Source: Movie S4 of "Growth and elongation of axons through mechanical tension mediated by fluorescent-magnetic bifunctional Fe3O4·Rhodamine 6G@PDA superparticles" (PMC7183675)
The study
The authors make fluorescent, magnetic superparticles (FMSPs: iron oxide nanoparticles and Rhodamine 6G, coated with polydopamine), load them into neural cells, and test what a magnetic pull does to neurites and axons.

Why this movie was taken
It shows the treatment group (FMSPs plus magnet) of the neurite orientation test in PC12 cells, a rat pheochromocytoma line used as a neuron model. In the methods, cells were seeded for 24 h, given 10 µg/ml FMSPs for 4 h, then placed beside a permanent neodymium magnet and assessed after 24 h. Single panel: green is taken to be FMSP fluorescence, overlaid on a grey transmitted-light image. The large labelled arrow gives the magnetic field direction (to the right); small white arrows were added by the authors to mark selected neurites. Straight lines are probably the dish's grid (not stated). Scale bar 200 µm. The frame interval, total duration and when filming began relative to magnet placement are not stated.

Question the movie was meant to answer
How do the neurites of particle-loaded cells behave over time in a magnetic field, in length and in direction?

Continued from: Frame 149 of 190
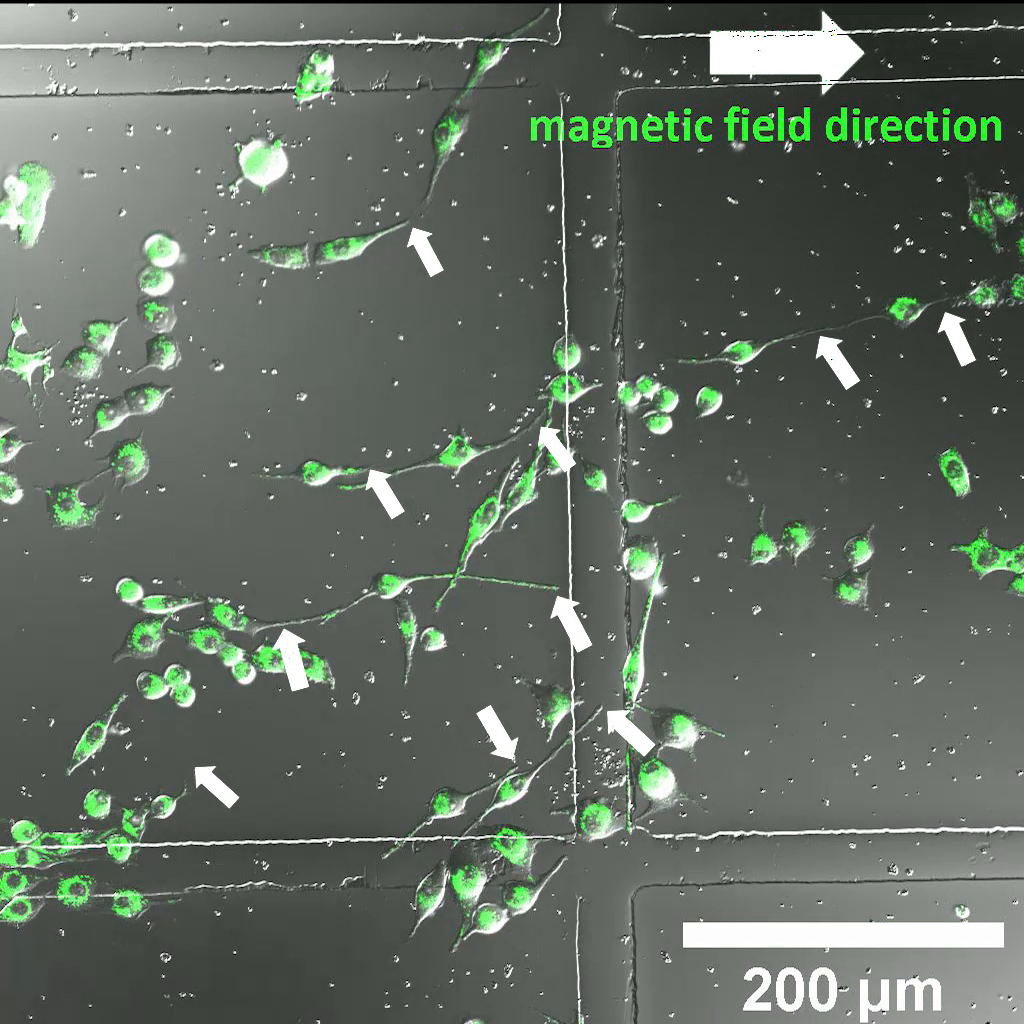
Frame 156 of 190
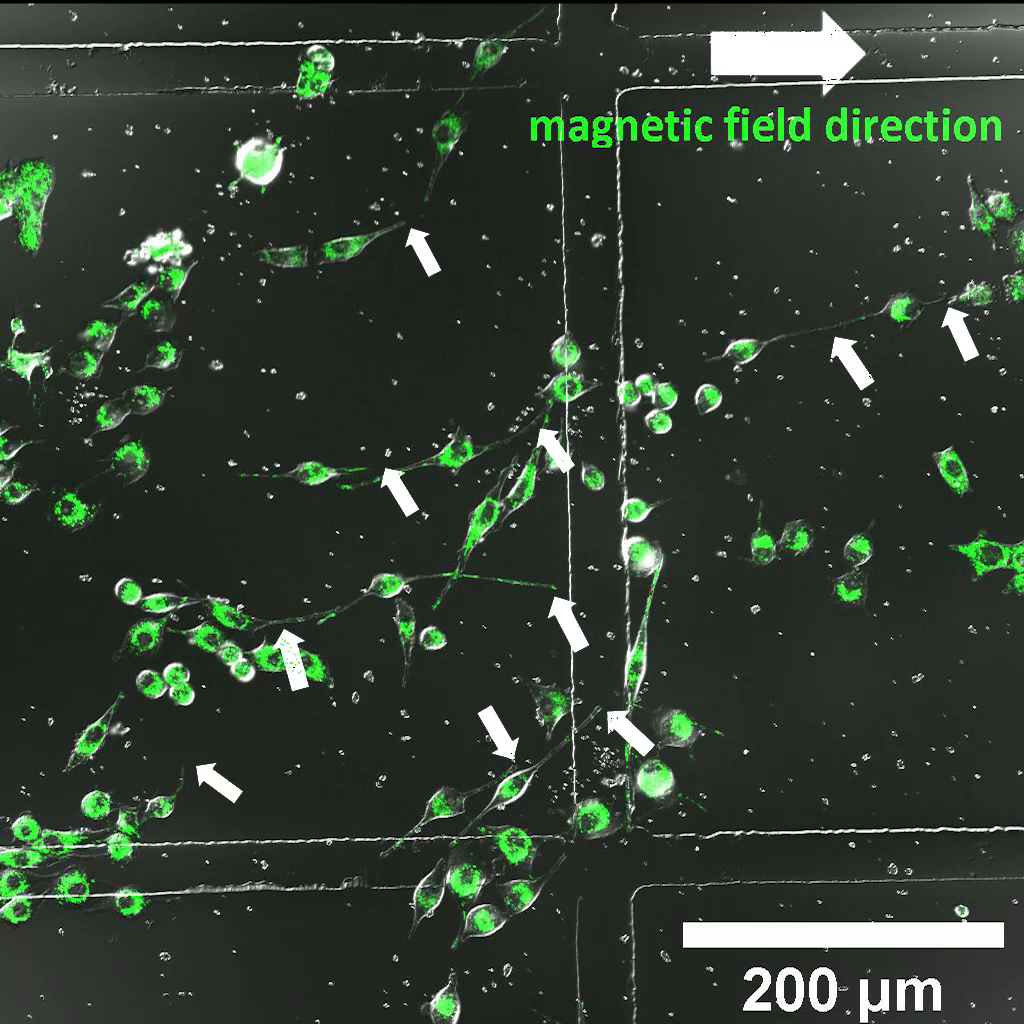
The left column of PC12 cells takes two different courses. The uppermost rounded cell stays smooth and refractile for several frames without cleaving, then abruptly becomes a cluster of bright blebs with little visible FMSP signal. This strong cortical contraction probably marks apoptosis; because it follows a rounding much longer than its neighbour's, death out of a stalled mitosis is possible, though nothing here reports chromosomes. The adjacent round cell cleaves almost at once and its two loaded daughters flatten, so the guess that rounding led to division is borne out only for this one.

Along the chain toward the magnet, the rear arrowed cell draws in its trailing process by roughly 20 µm, mostly in the first step, while its soma stays put and its long magnet-facing neurite persists. Its partner contacts may stabilise that side as readily as magnetic pull does.

The left mid-field cell, however, extends its process away from the magnet by about 10 µm, and the lower-left arrowed neurite regains a similar length, steeply across the field. Local growth-cone dynamics still outweigh any uniform directional bias.

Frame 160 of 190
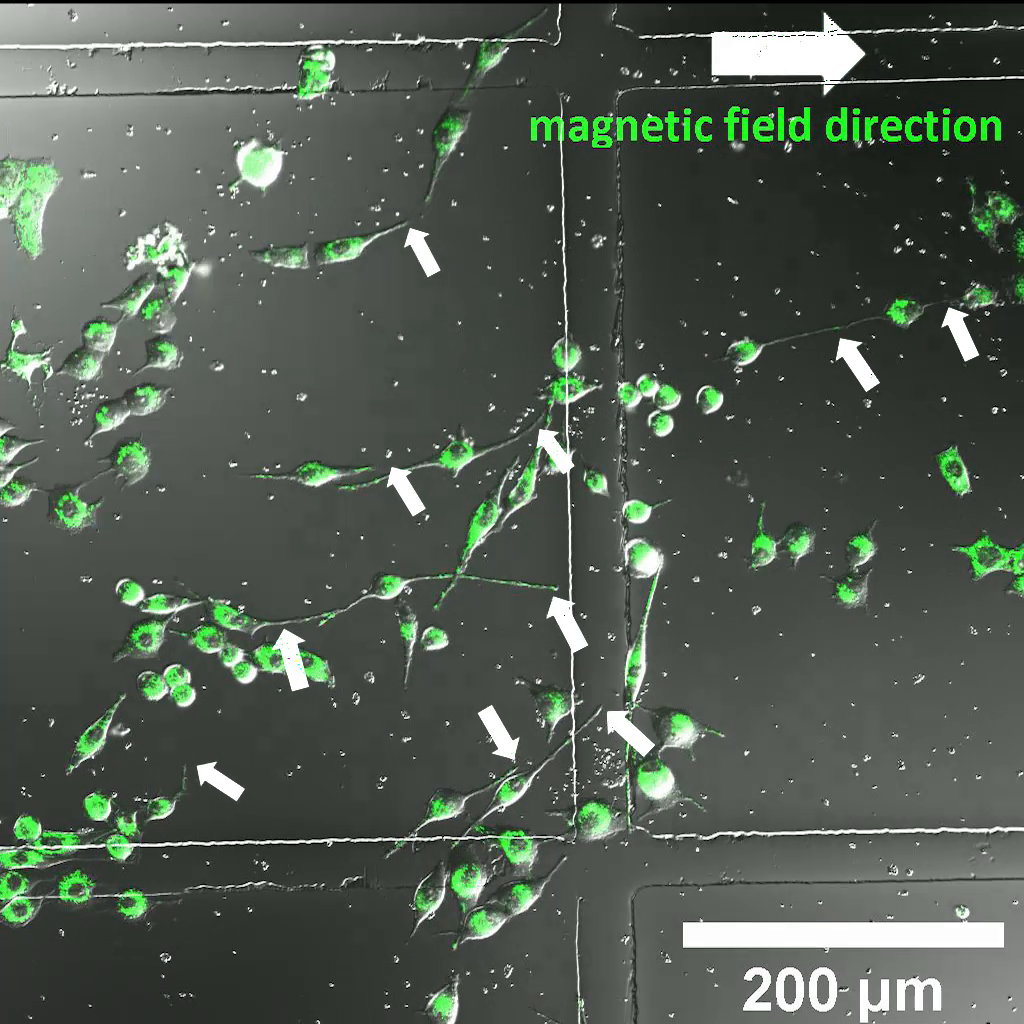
Most PC12 processes hold in this interval, so adhesions and existing contacts still dominate neurite geometry. The left mid-field cell is an exception: it loses roughly 8 µm of the process facing away from the magnet, cancelling most of its recent gain. Its opposite tip appears to advance by about 5 µm while the soma barely moves. This small shift favours the magnet, but it remains within the range of the reversible probing seen earlier.

In the chain, both links persist without towing of the somata. An FMSP grain becomes distinct midway along the longer neurite in the last two frames, showing that particles can lie within the shaft. Earlier signal lay nearer the magnet-side cell; if this is the same cargo, it moved away from the magnet, probably by microtubule transport, but its identity is uncertain.

The blebbed left-column cell remains a granular cluster without respreading, which strengthens the apoptosis reading. The round cells nearby show no new division.

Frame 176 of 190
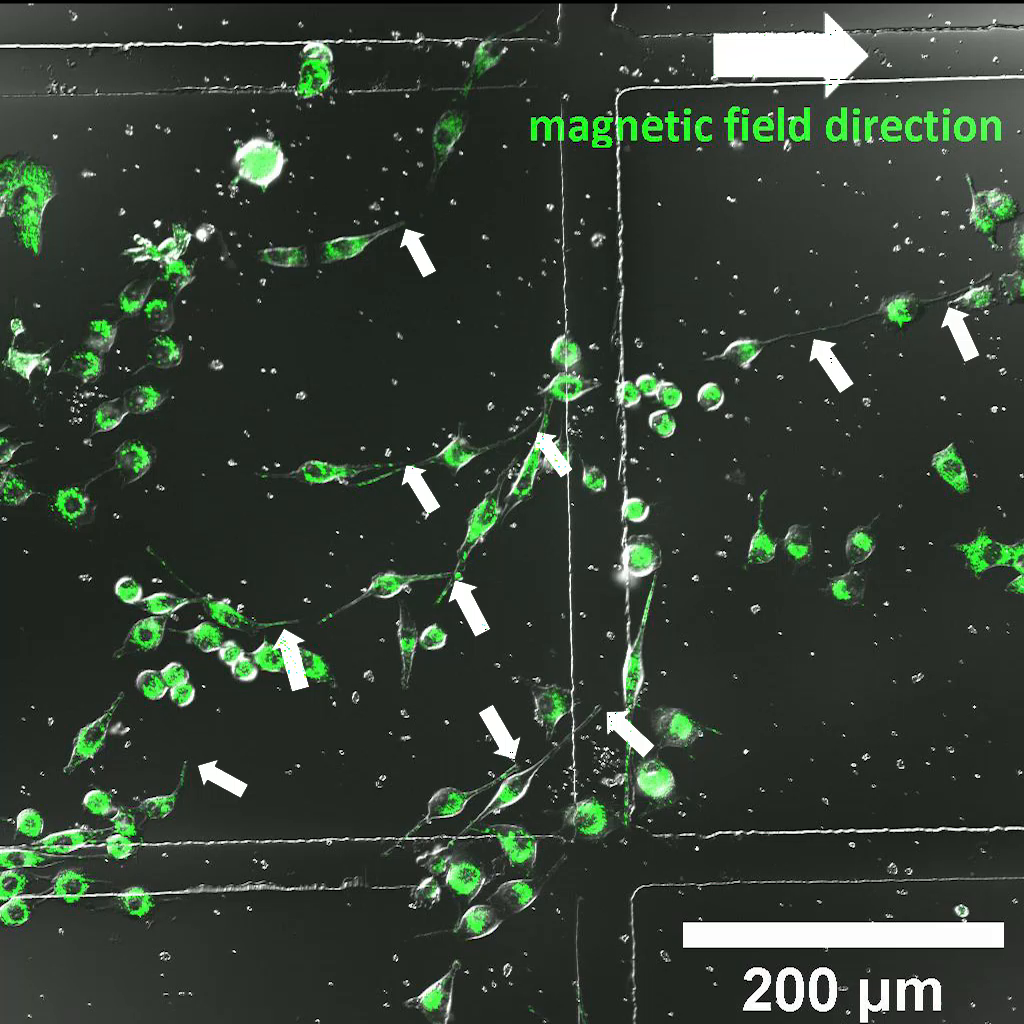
The long mid-field neurite, one of the movie's steadiest, finally collapses. Its magnet-facing tip first draws back by about 20 µm, then loses another 40 µm or so within the last few frames, stopping near the neighbour's crossing process while the soma stays put. Gradual loss of adhesion followed by release and actomyosin contraction probably explains this slow-then-fast course. Because FMSP signal lay along this field-aligned shaft, neither loading nor orientation secures a neurite indefinitely.

Contacts also part. The link behind the same cell now shows a gap of roughly 10–15 µm, and the steep neighbour's process retreats about 10 µm from the upper pair's tip, so cell contact is not a permanent anchor either. In the left group, the remnant of the old broken link, about 25 µm long at the start, regrows to about 50 µm, carrying particles obliquely away from the magnet and probably retracing its former path.

The chain's links persist, but its rear cell regrows part of its lost trailing process early on. A bipolar cell below the lower grid line loses its processes, rounds and then breaks into granular pieces, so it is probably dying.

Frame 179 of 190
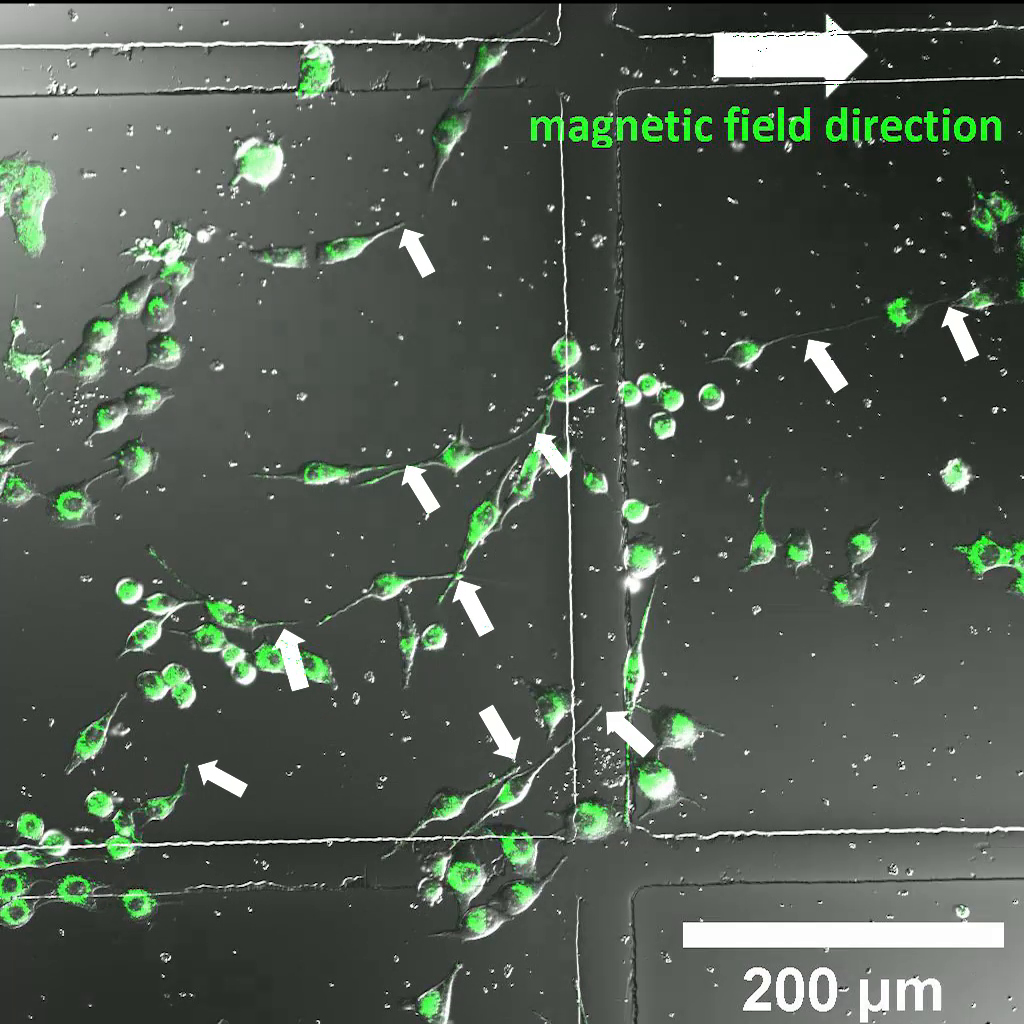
A PC12 cell right of mid-field abruptly loses its flat shape in the first step, and its cortex probably contracts hard. The FMSP-loaded cell, over 30 µm long before, becomes a compact, refractile body narrowing to about 24 µm, with a knobbly rim. Blebbing suggests early apoptosis, as in the cells that blebbed and never respread, but mitotic rounding can look similar at first; no division or fragmentation has followed. Its loaded neighbours keep their shapes, so particles or field cannot be blamed. In the lower-left group, a spindle cell along the grid line also seems to shorten and round, perhaps for mitosis.

Both links of the chain survive, with no magnet-ward sliding of the somata. The collapsed mid-field neurite shows no clear regrowth, so its loss outlasts these few steps. The upper pair and most other processes hold, while the left-group remnant may gain a few micrometres away from the magnet. Local adhesion and cortical tension, rather than collective pull, still explain the changes.

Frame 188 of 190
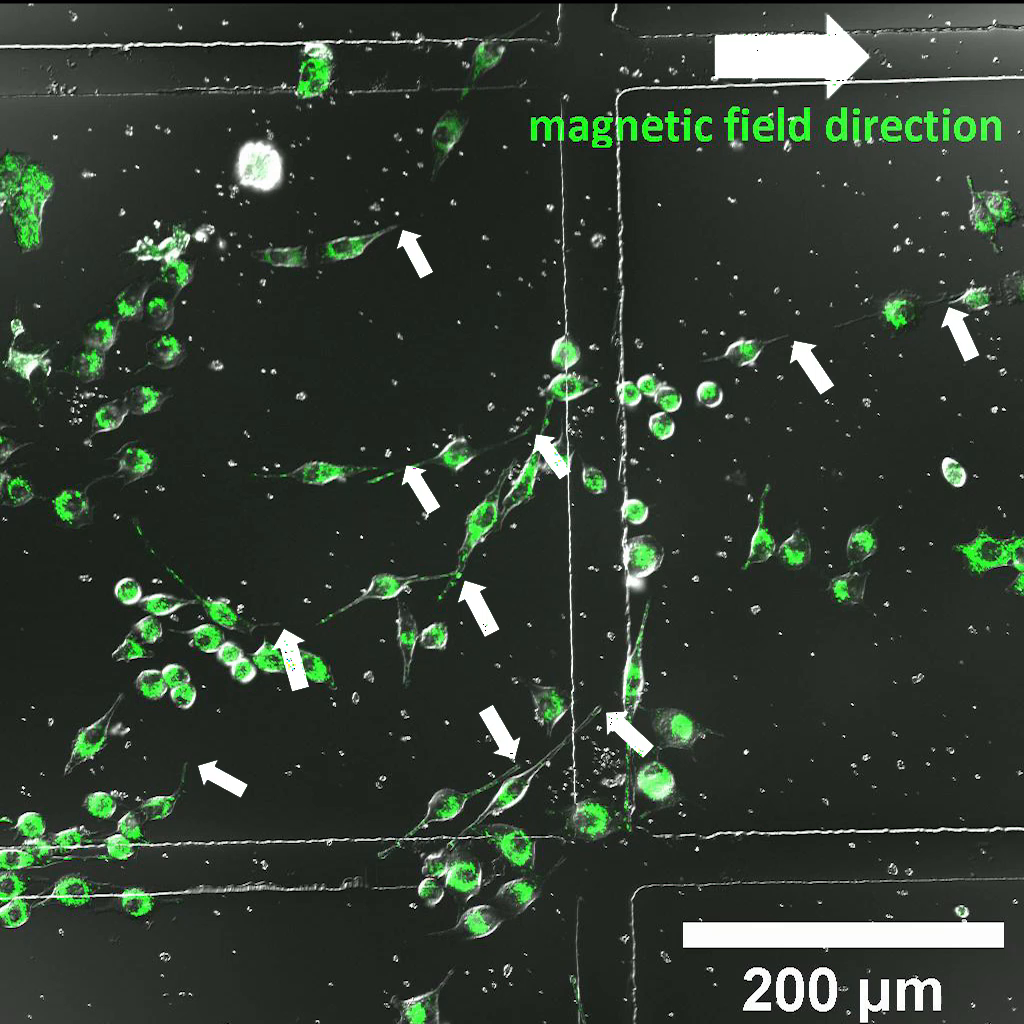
The chain's long contact fails: the rear cell's magnet-facing neurite stays linked through the first half of the interval, then parts. It leaves a stub of roughly 30 µm, a gap of about 25 µm, and an FMSP-bearing process on the next cell's side. Both somata barely move, so loss of a weak contact and elastic or actomyosin recoil explain this better than towing, though a thread too thin to see could remain.

In the left group, the particle-bearing process extends another 20 µm or so, obliquely away from the magnet. Loaded neurites thus still grow against the field.

The large round cell above the upper pair abruptly becomes intensely refractile and knobbly, with little visible FMSP signal, probably through apoptotic blebbing. Strong scattering may hide the particles. The compact cell right of mid-field shrinks early on to a bright oval of about 25 by 15 µm and stays condensed without cleaving. Most dividing cells in this movie cleaved within about five frames of rounding, so death is now likelier than mitosis, though it has not fragmented.

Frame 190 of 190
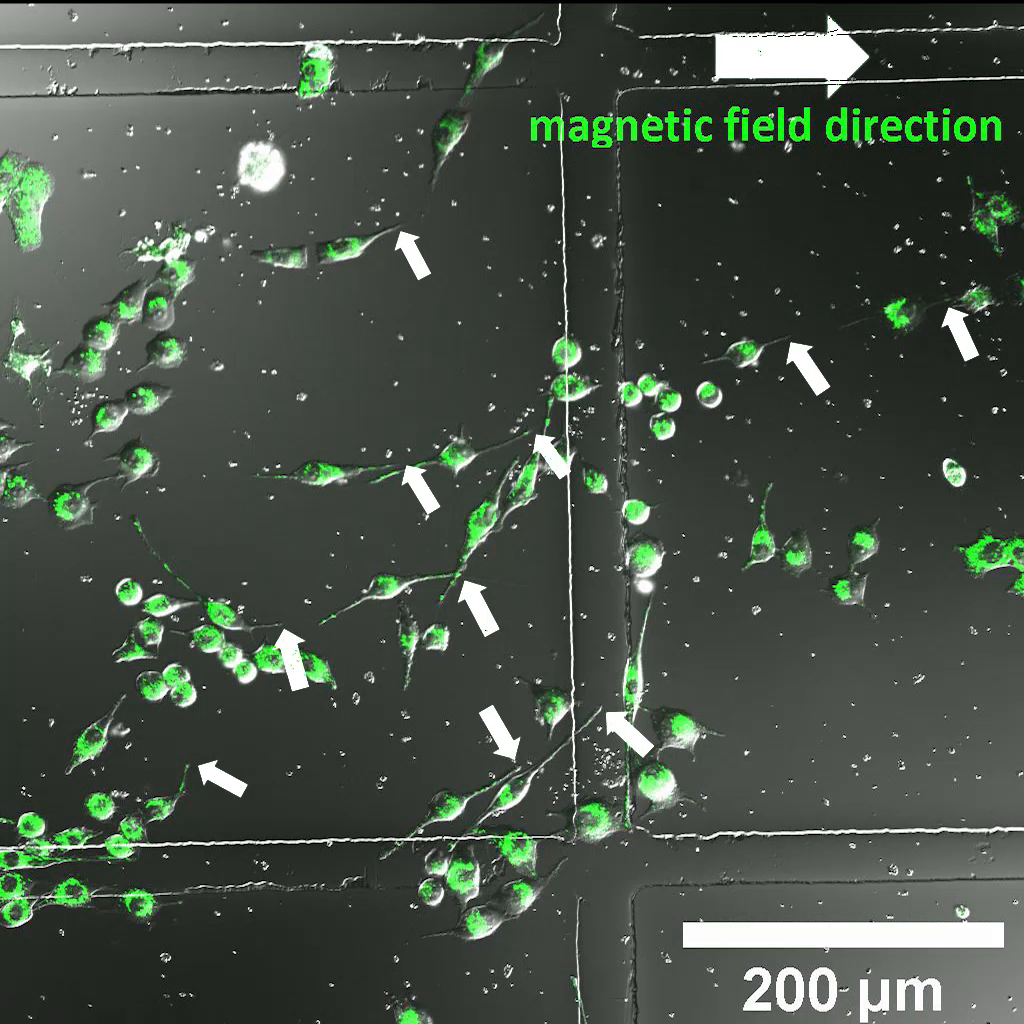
The PC12 population holds nearly still over the last two steps, so existing adhesions and contacts are maintaining its geometry. The chain's broken contact does not re-form: the rear cell keeps its magnet-facing stub and the next cell its thin process pointing back, with no clear movement of either soma. The link between the next two chain cells remains. In the left group, the particle-bearing process keeps its recent growth away from the magnet, so that extension was not immediately reversed.

The knobbly cell above the upper pair stays compact and refractile, consistent with apoptosis but without visible fragmentation. The oval cell right of mid-field still shows no cleavage more than ten frames after it contracted, which favours death over division without proving it.

Over the whole movie, neurites grew and retracted both toward and away from the magnet, while division often reset them along inherited axes. A weak directional bias remains possible, but showing it would need angle and length measurements against unloaded and no-magnet controls.

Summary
Neurites in these FMSP-loaded PC12 cells reflect competition between growth-cone advance, adhesion, contractility and the cell cycle. No time scale is given, so times are frame numbers. At frame 4 many loaded cells already bear neurites at varied angles.

By frame 85, the chain reaches further toward the magnet through division, migration and outgrowth, and the long mid-field neurite has advanced about 25–30 µm. Both gains follow existing axes. The upper bipolar cell withdraws its processes, divides around frame 56, and its daughters rebuild along the old line. Between frames 85 and 130, several processes shorten or regrow, both toward and away from the magnet; the lower-left arrowed neurite is lost when its cell divides (frames 92–96), and a long link into the left group parts (about frame 112).

Loss later becomes more prominent. Some cells round and divide, and several bleb or fragment and never respread, probably dying (from frame 130). The mid-field neurite collapses, mostly between frames 173 and 175, and the chain's long contact parts by frame 188. Meanwhile, the remnant of the left-group link regrows away from the magnet. Adhesion, contacts and contractility probably explain most changes; a small magnetic contribution remains possible.

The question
The movie answers this partly. It shows that loaded neurites remain dynamic in length: the mid-field neurite lengthens toward the magnet (mainly frames 4–65), holds for about 100 frames, then collapses by frame 176, while others repeatedly extend and retract; the one near the lower junction does so three times by frame 125. It does not show a consistent turn toward the field. The favourable chain (frame 85) and mid-field neurite already pointed roughly magnet-ward at frame 4; steep and opposite-facing neurites persist, and one regrows away late (frames 165–190). Growth away from the magnet does not exclude alignment along the field axis: in another study, loaded PC12 neurites favoured both directions along it, with the median angle falling from 46° to 36° (PMC9653228). A shift that small needs blinded measurement of all neurites against no-magnet and unloaded controls. The arrows mark selected neurites, and magnet timing is unknown.

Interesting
1. Neurite-bearing cells divide, and daughters often re-flatten along the mother's axis (frames 58–85, 117 and 144). Incomplete differentiation and retained adhesions could explain this; in epithelial cells, retraction fibres carry such a memory of the mother's shape (PMC7614879). I am confident of the divisions, moderately of the inheritance. Imaging actin, paxillin and spindles, then removing retraction fibres by laser, would test it.

2. Many cells look rounder and shorter-processed by frame 190, with little recovery of some losses, and probable deaths are seen only from frame 130. Phototoxicity, medium depletion, crowding or particle stress could contribute. I am moderately sure of the trend, unsure of the cause. Varying light dose and particle load, with unimaged controls and caspase and viability reporters, would separate these.

3. FMSP signal seems more compact beside or around the nucleus in many late cells, without consistently favouring the magnet side. Lysosomal clustering could place most force on the soma; rounding or changed focus could mimic it. My confidence is low. Three-dimensional imaging with LAMP1, dynein inhibition and magnet reversal would test it.

